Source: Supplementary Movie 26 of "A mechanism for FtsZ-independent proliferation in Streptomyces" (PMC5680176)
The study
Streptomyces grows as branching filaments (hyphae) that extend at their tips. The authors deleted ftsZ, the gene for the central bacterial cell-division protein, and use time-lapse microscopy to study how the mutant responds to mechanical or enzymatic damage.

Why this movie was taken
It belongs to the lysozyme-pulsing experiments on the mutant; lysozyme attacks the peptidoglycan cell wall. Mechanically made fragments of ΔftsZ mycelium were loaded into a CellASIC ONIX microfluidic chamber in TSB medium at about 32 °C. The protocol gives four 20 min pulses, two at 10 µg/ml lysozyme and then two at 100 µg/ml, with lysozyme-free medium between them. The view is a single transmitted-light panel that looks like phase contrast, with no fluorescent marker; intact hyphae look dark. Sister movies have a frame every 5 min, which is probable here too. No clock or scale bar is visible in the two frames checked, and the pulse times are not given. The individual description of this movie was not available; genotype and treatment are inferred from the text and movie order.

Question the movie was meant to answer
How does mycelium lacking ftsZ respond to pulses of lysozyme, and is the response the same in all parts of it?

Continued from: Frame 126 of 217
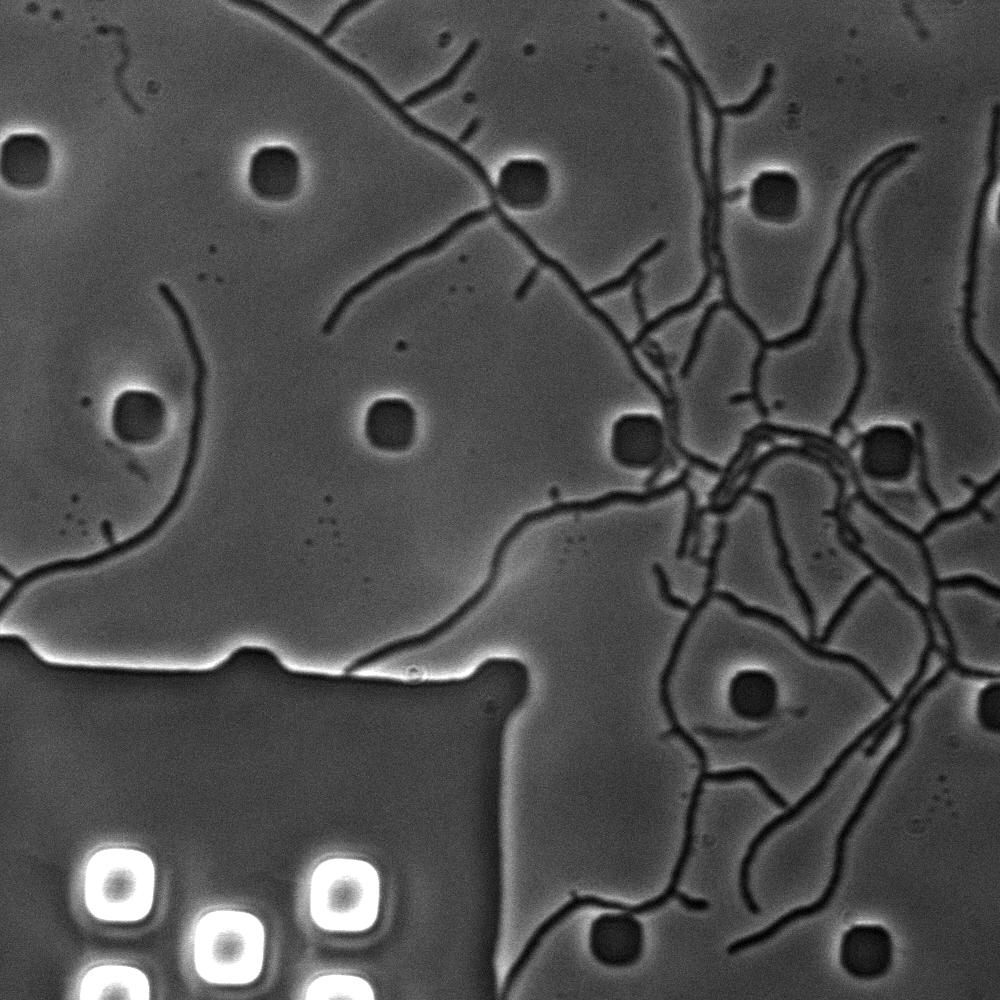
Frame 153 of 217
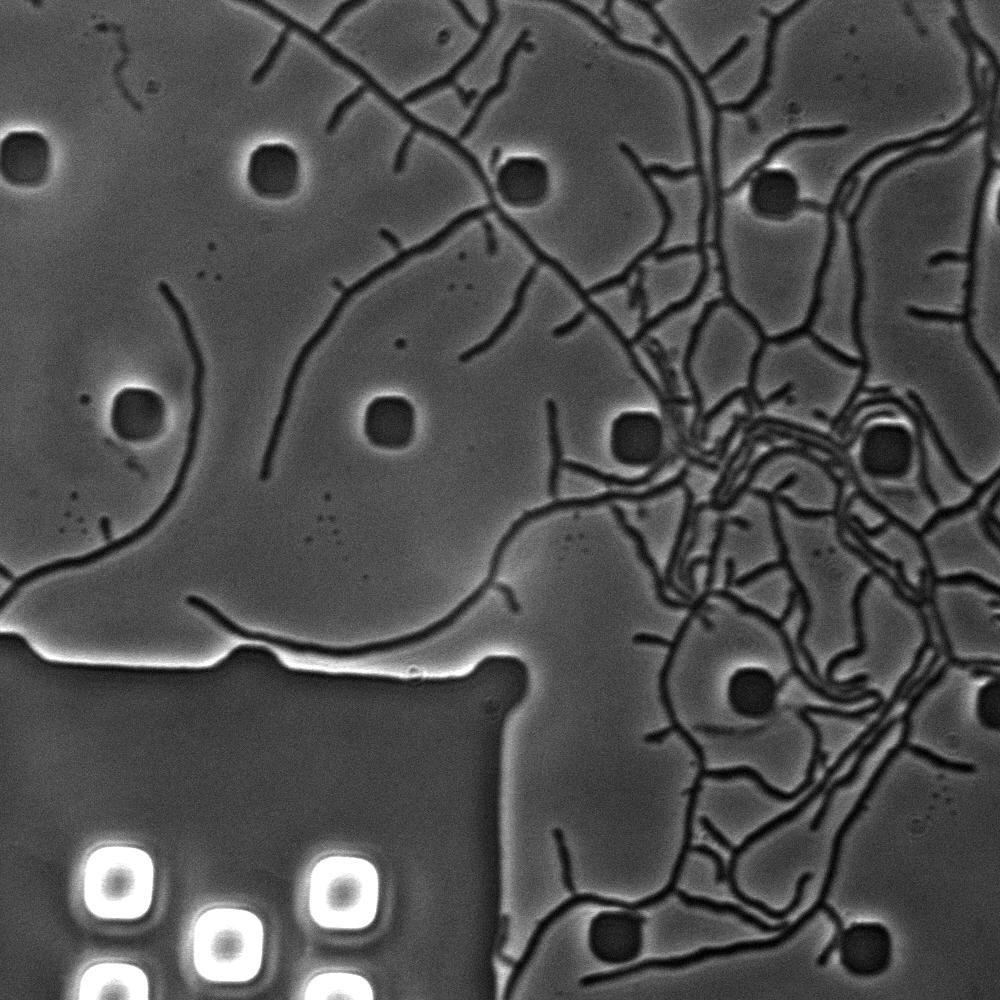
The main mycelium goes from vigorous growth to a simultaneous standstill. First its growth falters: around frames 128 to 130 new extension drops to roughly a third over most of the network, then recovers within two or three frames. Tips then run faster than before, the branch beside the upper pillar reaching about 1.3 hyphal widths per frame, and side walls keep sprouting branches. This branch and the one along the chamber wall each add about 17 widths. Between frames 140 and 141 tips stop everywhere on the network, old axes and young spurs alike, and none resumes by frame 153 (about an hour at 5 min per frame).

Crowded and isolated tips stopping within minutes rules out local starvation. A change in the medium, such as a lysozyme pulse, could do this. However, these tips trace back to one founding rod and may share one cytoplasm, while the separate left-hand hypha stopped about 20 frames earlier. A single breach or loss of pressure spreading through each connected mycelium would therefore explain the timing at least as well. After the stop the upper-pillar branch pulls back by about half a hyphal width, little more than 1 to 2% of its length, which fits a small fall in turgor. Hyphae stay phase-dark without bulging or bursting, so this is arrest, not visible lysis.

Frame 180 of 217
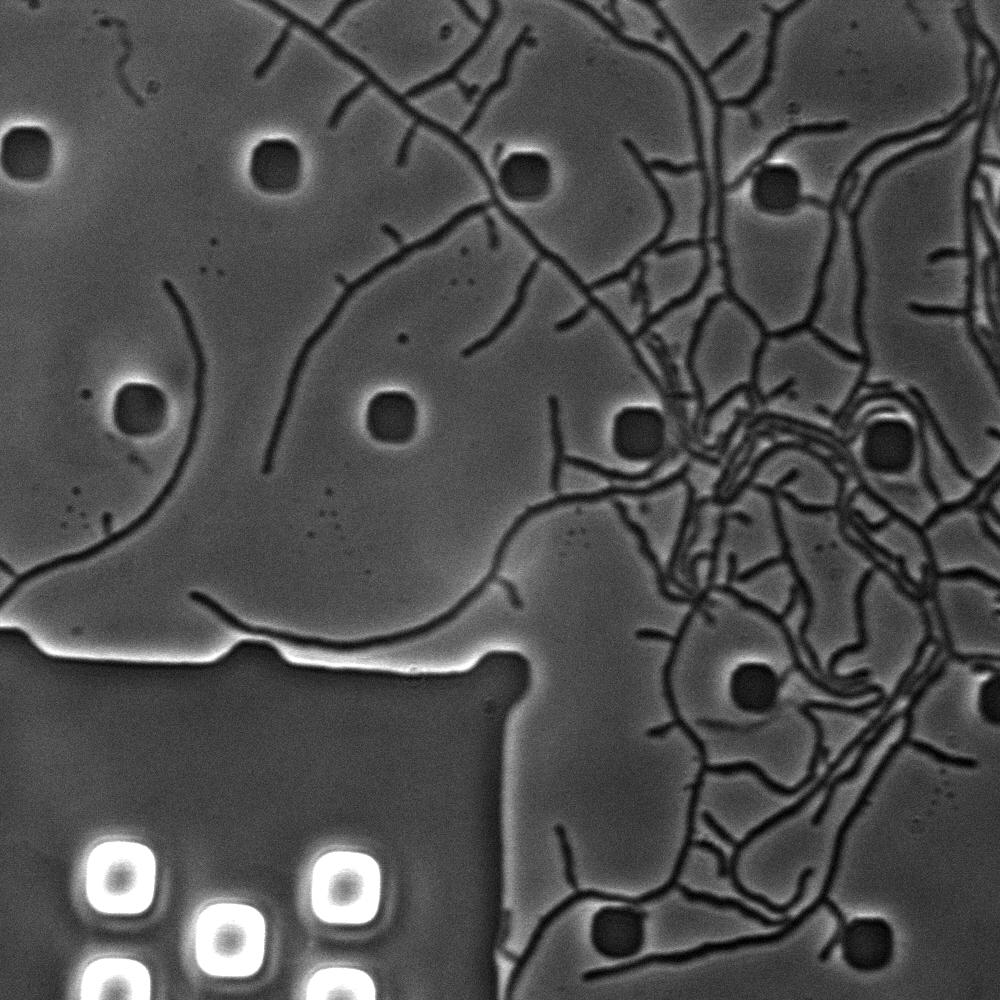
The mycelium stays arrested: no tip that can be followed extends, and no new branch appears on its hyphae, over these 27 intervals (about 2¼ h at 5 min per frame). The exposed tip at the chamber wall, the long branch from the upper pillar and the short side spurs all keep their length and bends, and the left-hand hypha is still stopped.

If a 20 min lysozyme pulse triggered the arrest, its effect has outlasted the pulse, suggesting reduced turgor or disabled tip machinery rather than a brief pause. Connected cytoplasm offers another guess: without cross-walls, one unseen breach could lower the pressure behind many tips together. Hyphae stay phase-dark without bulging, so there is no gross emptying, but density does not prove viability.

The stop is not shared by everything nearby. At the far right margin, dark hyphae slide and bend into view over about frames 159 to 164, and then they too lie still. Hyphae beyond the edge were probably still growing and pushing them in, so some mycelium apparently kept going for about 20 frames (roughly 1.7 h) after the network here had stopped. Whether it belongs to the same individual cannot be seen.

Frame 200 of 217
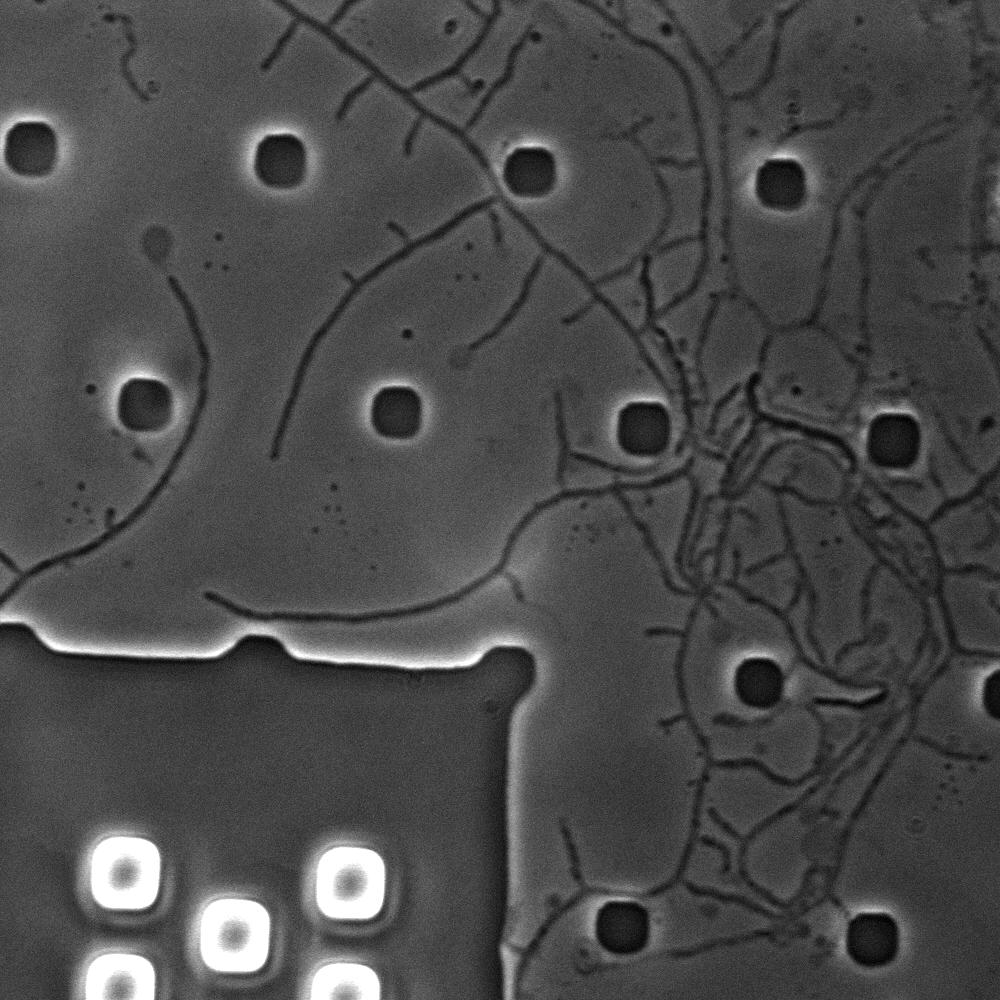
The mycelium is now lysing, ending the long arrest. Hyphae keep their length and most of their density into the early 190s, though from about frame 191 short pale gaps interrupt the dark contents of at least one hypha above the arch, so its cytoplasm is already discontinuous. Paling then sweeps in from the right: the right-margin hyphae have lost about half their contrast by 197 to 198, the centre by 199 to 200, and by 200 most of the crowded network is faint shells. This speed and direction, about 15 min across the field if frames are 5 min apart, fit lysozyme arriving from one side, probably in a 100 µg/ml pulse, and cutting the wall until it can no longer hold turgor. A pale, round body appears just beyond the left-hand hypha's tip between frames 198 and 199, and another at a branch end. They look like extruded protoplasm, so some pressure must have persisted through the arrest.

The response is uneven. The left-hand axes thin and pale but keep more contents, in keeping with later exposure. A few short segments, notably on the arch and beside the lower pillar, stay strikingly dark between emptied stretches, so something seals them, possibly cross-membranes or other FtsZ-independent plugs. Their viability is unproven. The right-margin hyphae, which had moved last, are among the first to fail.

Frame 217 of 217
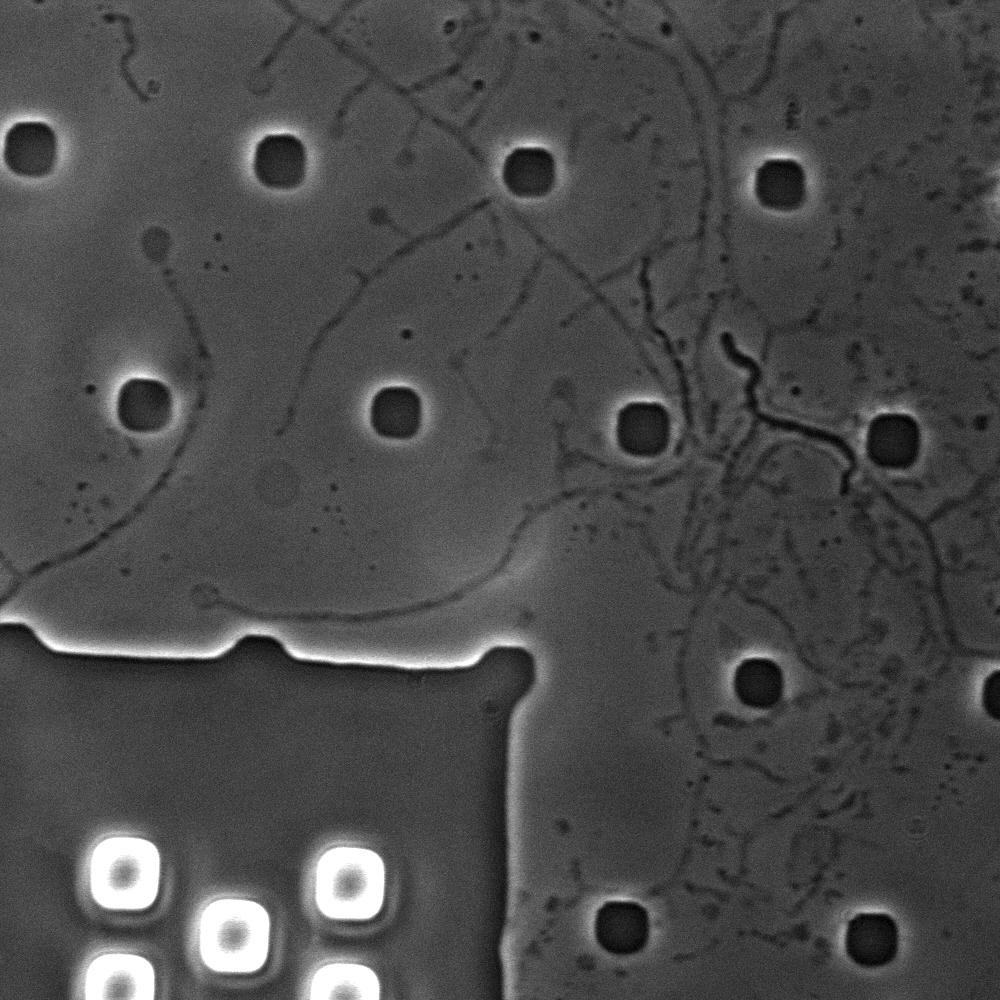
One short compartment on the arch survives and regrows while the mycelium around it dies. Its upper end extends from early in the interval, adding about five hyphal widths in 17 intervals (about 85 min if 5 min apart). The opposite end adds about three and turns off the old axis. The segment stays dense beside emptied stretches, so something sealed it and held turgor, probably cross-membranes, which are known to form without FtsZ (PMC4909990), and growth sites then formed near its ends. This shows that the arrest was reversible, at least here.

Density alone did not predict survival: the dark segment beside the lower pillar is gone by frame 203. The dark strand above the central pillar does not lengthen. Its wavy outline matches the original long fragment, so it is probably that old, inert shell, uncovered as the younger hyphae clear, rather than a surviving compartment.

Elsewhere, lysis spreads. The left-hand axes, including the separate hypha that had stopped first, pass half-emptied at about frames 200 to 201 and are nearly empty by 203. Mycelia with different histories thus fail within minutes of their neighbours, as expected of an agent in the medium. The crowded network breaks into granular remnants, as its walls are probably digested further. Round bodies appear at several branch ends, abruptly at the tip of the upper-pillar branch between frames 201 and 202 but slowly and late at the tip by the chamber wall. The survivor was therefore probably spared by isolation from the emptied stretches, not by escaping exposure.

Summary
*Streptomyces* hyphae grow by adding wall at turgor-driven tips, with DivIVA known to mark growth and branch sites. This ΔftsZ mycelium does so vigorously. Times assume 5 min per frame.

The sheared fragments do nothing measurable for over an hour. One short rod then regrows (from about frame 18, with a clear hook by 24, 2 h) while the other visible fragments fade, probably from lethal shear damage. Its first branches appear by frame 73 (6 h), and by frames 100–140 (8–11.7 h) it has become a branching network, joined by a hypha from the left.

Growth stops one mycelium at a time, without lysis. The left-hand hypha halts at frame 120–121 (10 h). The main network falters at frames 128–130, recovers, and halts everywhere between 140 and 141 (11.7 h). Hyphae sliding in at the right margin move until about 164. All then stay stopped. From about frame 195 to 203 (16–17 h) hyphae pale abruptly in a sweep from right to left, and several tips extrude round bodies, as expected when lysozyme weakens the wall faster than it can hold turgor. One dense segment on the arch stays intact and extends from both ends by frame 217 (18 h).

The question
The movie answers partly. The mycelium mostly lyses, but not uniformly. Frames 195–203 show right-hand and central hyphae emptying first and left-hand axes slightly later. Frames 200–217 show a dense arch segment surviving beside emptied stretches and regrowing. Survival therefore probably depends on local isolation, by cross-membranes, which are known to form without FtsZ (PMC4909990), though no membrane is visible.

Companion Movie 20, described as the four-pulse treatment of ΔftsZ, behaves alike. It shows the same field as Movie 21, and Movie 21 shares a one-frame brightness jump at frame 49 with this movie, so the recordings probably belong to one run. There too most hyphae stop, then empty, and several dense segments survive and regrow, so the survivor here is not a single oddity.

Whether the growth arrests are earlier, sublethal responses is open. Pulse times are unknown, so no event can be matched to a dose, and this field has no untreated control or wild type. Movie 27, apparently started from spores, keeps growing through the times of both arrest and lysis here, but its treatment is not described.

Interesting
1. Arrest goes mycelium by mycelium, each within about one frame, at frames 120, 140 and about 164. In Movie 21 one arm of the network stops near frame 130 while another grows on to about 160. A field-wide change in the medium would not be expected to do this. One breach lowering pressure through connected cytoplasm, or a stochastic hit by mild lysozyme, fits better. The upper-pillar branch shortens slightly after stopping, consistent with some turgor loss, yet pressure remains to extrude bodies later. I am confident of the timing, not the cause. Logged pulses, mock pulses, laser cutting of one hypha and DivIVA-fluorescent tips would test it.

2. The survivor regrows at both ends, turning off the old axis at one. New growth poles may form beside internal seals. The regrowth is clear; the mechanism is a guess. Membrane dye, fluorescent D-amino acids and labelled DivIVA would show whether seals precede damage and where wall synthesis restarts.

3. Lysis, unlike arrest, is ordered by position: half the contrast is lost at about frame 198 at the right margin and 200–201 at the left, including the separate left-hand hypha. This fits an agent spreading through the medium from one side. Confidence in the sweep is good, in lysozyme as its cause moderate. A fluorescent tracer in the pulse would show whether the front matches its arrival.

